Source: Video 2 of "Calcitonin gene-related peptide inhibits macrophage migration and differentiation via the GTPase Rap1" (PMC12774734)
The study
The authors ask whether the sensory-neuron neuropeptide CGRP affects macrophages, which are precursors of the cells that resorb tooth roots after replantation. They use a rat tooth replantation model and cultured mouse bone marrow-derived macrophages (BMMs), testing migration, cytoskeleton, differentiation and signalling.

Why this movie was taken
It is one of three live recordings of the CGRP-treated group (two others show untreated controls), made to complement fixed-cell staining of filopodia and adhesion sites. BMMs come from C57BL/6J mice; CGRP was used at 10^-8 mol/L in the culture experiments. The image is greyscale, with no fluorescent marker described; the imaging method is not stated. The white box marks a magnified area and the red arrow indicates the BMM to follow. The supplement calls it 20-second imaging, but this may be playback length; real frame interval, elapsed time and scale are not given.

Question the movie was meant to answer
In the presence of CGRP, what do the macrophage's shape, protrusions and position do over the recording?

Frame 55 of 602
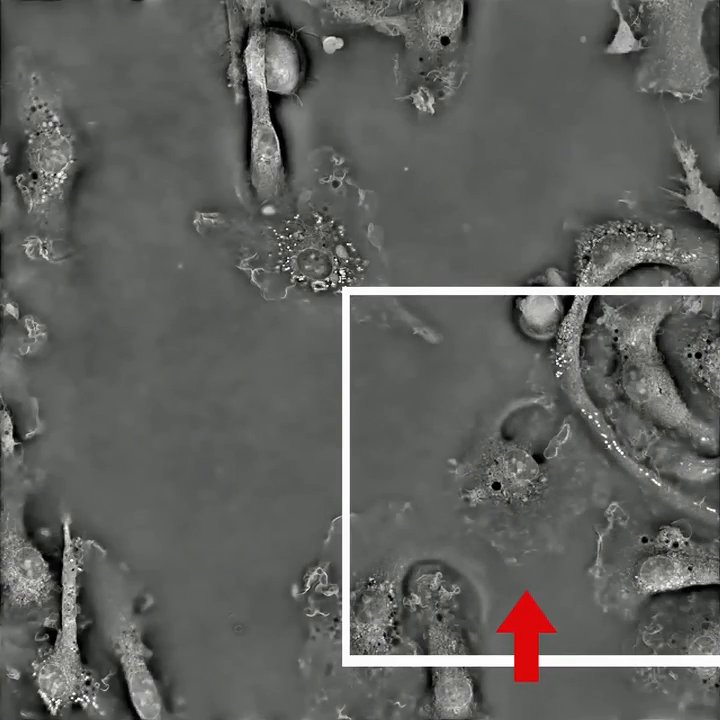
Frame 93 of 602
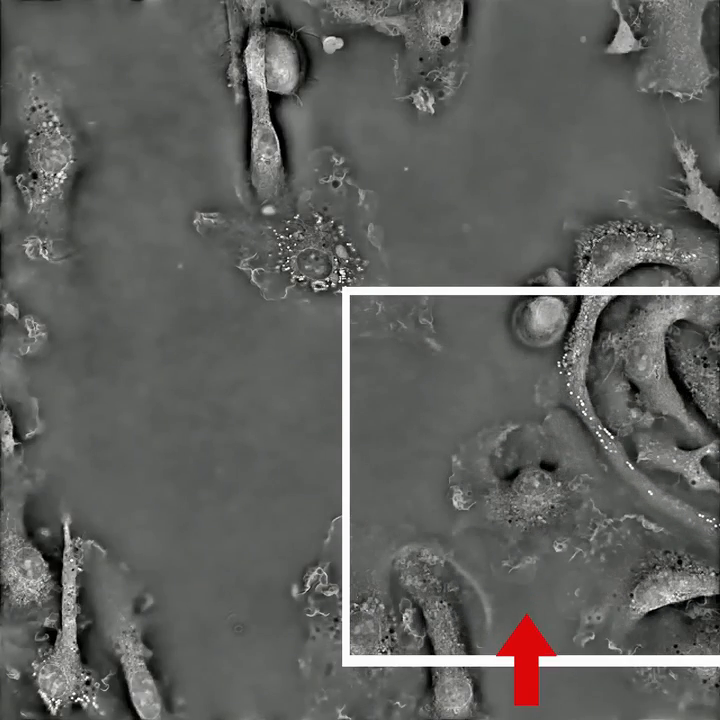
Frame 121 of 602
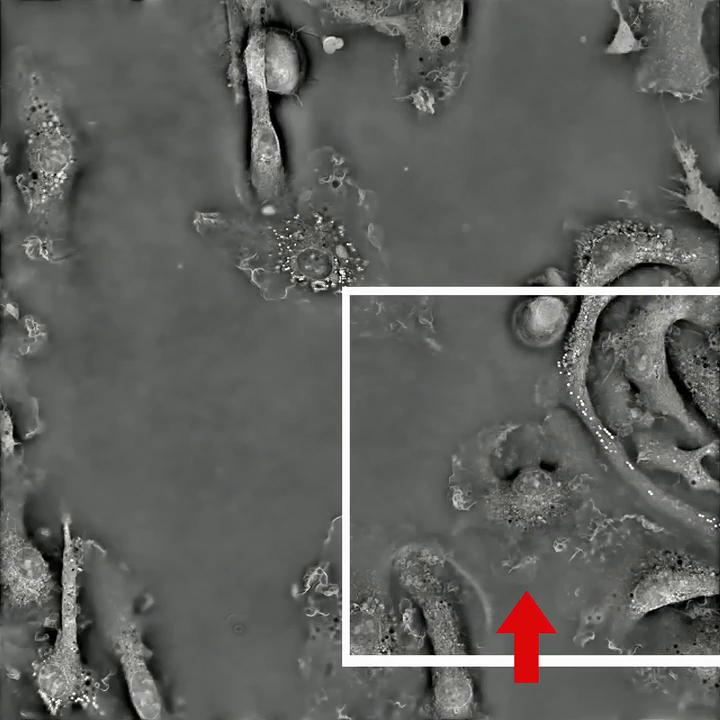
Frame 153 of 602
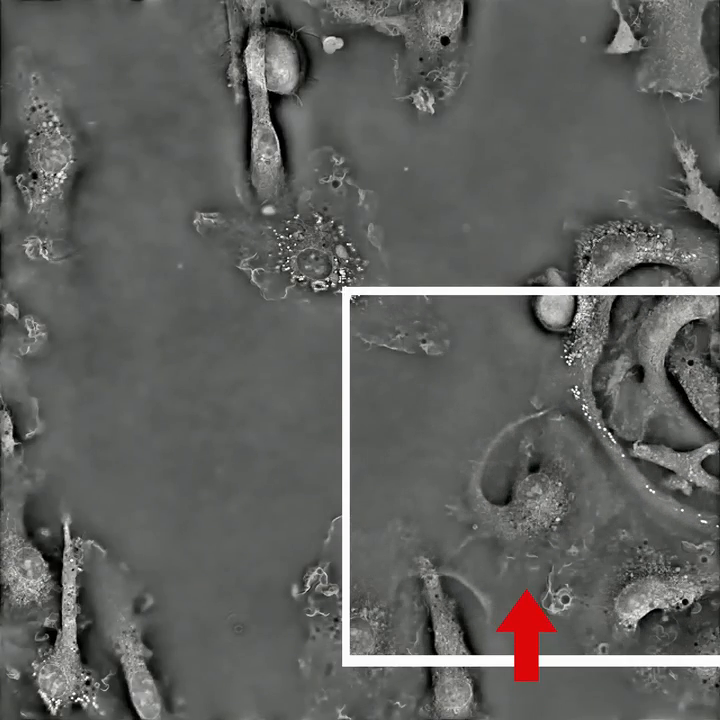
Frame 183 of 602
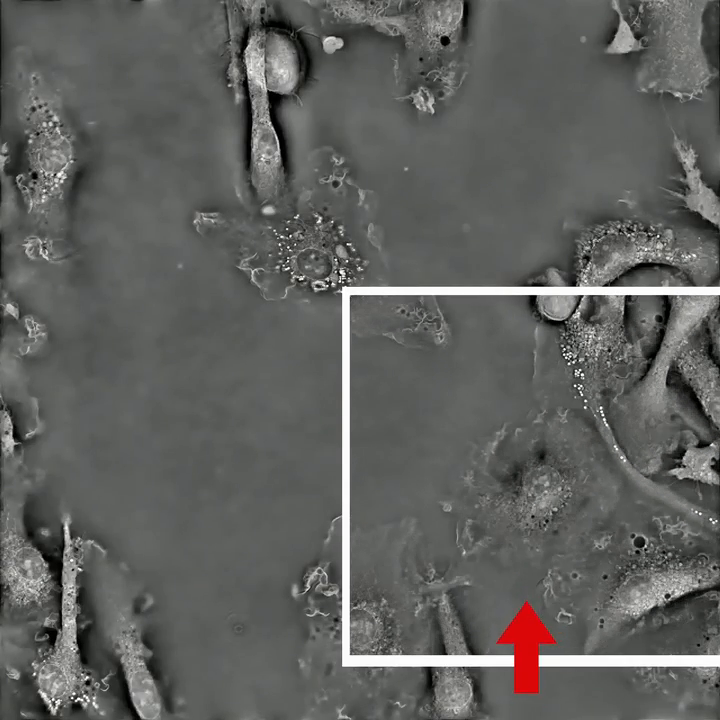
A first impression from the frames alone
Rim-bounded hollows beside the nucleus could be transcellular openings that form, merge and close. Seen: by 35-55 the cell holds a smooth area inside an arched rim. By 69-86 there are two dark-edged hollows separated by a rib. They narrow at 93-121, widen again with thick arms at 138, become one large C-shaped hollow at 153-172, and mostly fill in as short folds appear at 183. The interior is nearly as smooth and featureless as bare dish. Known: in endothelial cells, lowering RhoA activity or strongly raising cAMP lets the thin cell body open into transient tunnels with a thickened rim, which actin-rich membrane then closes. Inference: CGRP commonly raises cAMP, so a similar opening in a flattened macrophage is worth testing. The notes favoured intact thin lamella and did not consider a tunnel. Thin lamella under a tensed rim remains at least as likely, and the dark edges may be optical halos.

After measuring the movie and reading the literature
Closed hollows beside a macrophage nucleus: holes unproven
One CGRP-treated immune cell shows rim-bounded hollows beside its nucleus that change shape and then disappear, but their dark edges are an optical halo also seen in an untreated cell, and the images cannot tell a true hole from a very thin sheet of cell.

The test that would decide this, a membrane dye or interference reflection across the pocket, cannot be run on these files, and the substitute I tried, surface texture, failed its own control. So whether the pockets are holes stays open.

What is seen: one marked macrophage, in one of five movies, carries pockets bounded by a bright arc beside its nucleus, and they change over the first third of the recording. The movie is a slideshow of about twenty pictures, each held for 30 frames, inside a surrounding field that does not change. The sequence rests on six pictures. A pocket is already there in the first picture, so 'form, merge and close' is inferred between pictures of unknown spacing.

The pictures show one pocket, then two divided by a rib, dim partly filled pockets, two large pockets inside a thick rim, and one large pocket with a small notch. Folds then appear, and by frame 235 the pockets are gone.

The most striking feature, the black crescent against the nucleus, is not evidence for a hole. In untreated Video 5 a cell with prongs leaves open bays of dish, and these show the same crescent fading to grey.

Texture does not settle it. The pocket at 175 is nearly as smooth as those bays (1.29 against 0.89-1.23), but lamella of the control cell is just as smooth (1.04). Pockets at 85 and 145 contain bright folded material, which the first description missed. Against a thin sheet, the 175 core is smoother and darker than this cell's own lamella. Against an open bay, the rim looks closed, and the core is darker than one control bay, though not another.

I favour ordinary margin remodelling (about 75%): thin sheet under a thickened arc (40%) or a bay enclosed by arms (35%). An opening through the cell is about 15%, a giant vacuole 7%.

A CGRP link is untested and unsupported by the counts: no clear closed pocket in two other treated movies (only 9 pictures each) or two controls. A second cell in the same movie has a rim-bounded dark gap.

The paper does not mention pockets in the passages read; stained cells in Figures 2 and 4 show no obvious ringed hole. Figures 1, 5, 6, 7 and mmc4 were not viewed because the call budget was spent. Endothelial tunnels are the nearest known structure I opened, and there the openings were shown with markers.

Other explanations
1) Opening through the cell (tunnel type), later closed by membrane: about 15%. For: closed smooth pocket with a thick rim at 145-175, then short folds. Against: 0 of 4 other movies; birth not recorded; only six pictures; material inside some pockets; no marker. The pocket at 175 is about two nuclear diameters long (about 75 px by eye against about 38 px). If a nucleus is about 10 micrometres (assumption; no scale) this exceeds the roughly 10 micrometre limit given for endothelial openings, a limit that need not hold in macrophages.
2) Very large fluid vacuole: about 7%. For: smooth contour; small vacuole-like bodies are dark here. Against: those are evenly black discs, the hollow is graded.
3) Purely optical or compression artefact: about 3%. Halo explains the crescent, not the bright arc and its changes.
4) CGRP or cAMP as cause: untested, and the counts give no support (1 of 3 CGRP movies, 0 of 2 controls; one cell). No cAMP or Rho readout accompanies the movie.

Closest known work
NEAREST OPENED: PMC5490010 (keyword passages): transendothelial macroaperture tunnels encircled by an actomyosin cable, limited to about 10 micrometres; its reference list includes Maddugoda 2011, cAMP signalling by a bacterial toxin inducing tunnels resealed by MIM and Arp2/3 (not opened). Same: transient rim-bounded pocket in a flat cell. Differs: endothelial, toxin-induced, opening shown with markers. What is left as new: only a possible candidate in one primary macrophage without toxin, with the opening itself unproven.
PMC10959525 (opened, keyword passages): caveolin-1 limits tunnel expansion in HUVEC after RhoA inactivation; same similarity and difference.
PMC7554939 (opened, keyword passages): review of actin contacts in macrophage and osteoclast precursors; relevant cells, no matching hollow in the passages read.
PMC12527913 (search abstract only): purse-string movement at concave edges and crawling at convex edges of epithelial gaps; similar geometry, different tissue.
PMC4344630 and PMC4072758 (search openings only): C3 Rho inhibitor enters J774A.1 macrophages; no tunnels mentioned there. Seven searches found no macrophage tunnel paper.

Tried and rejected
Dark-pixel count as hollow size: reports halo, and the broader threshold stays high in later pictures without a hollow. Texture as hole-versus-sheet test: failed its control, since open bays (0.89-1.23) and control lamella (1.04) overlap. Brightness: hollow plateaus are darker than dish, but halo shifts the baseline and the two control bays disagree (86-97 and 79). Several boxes in a check fell on cell edges or spikes and were replaced; the 'control dish' box in a check also caught structure (p95 12.1) and is not used.

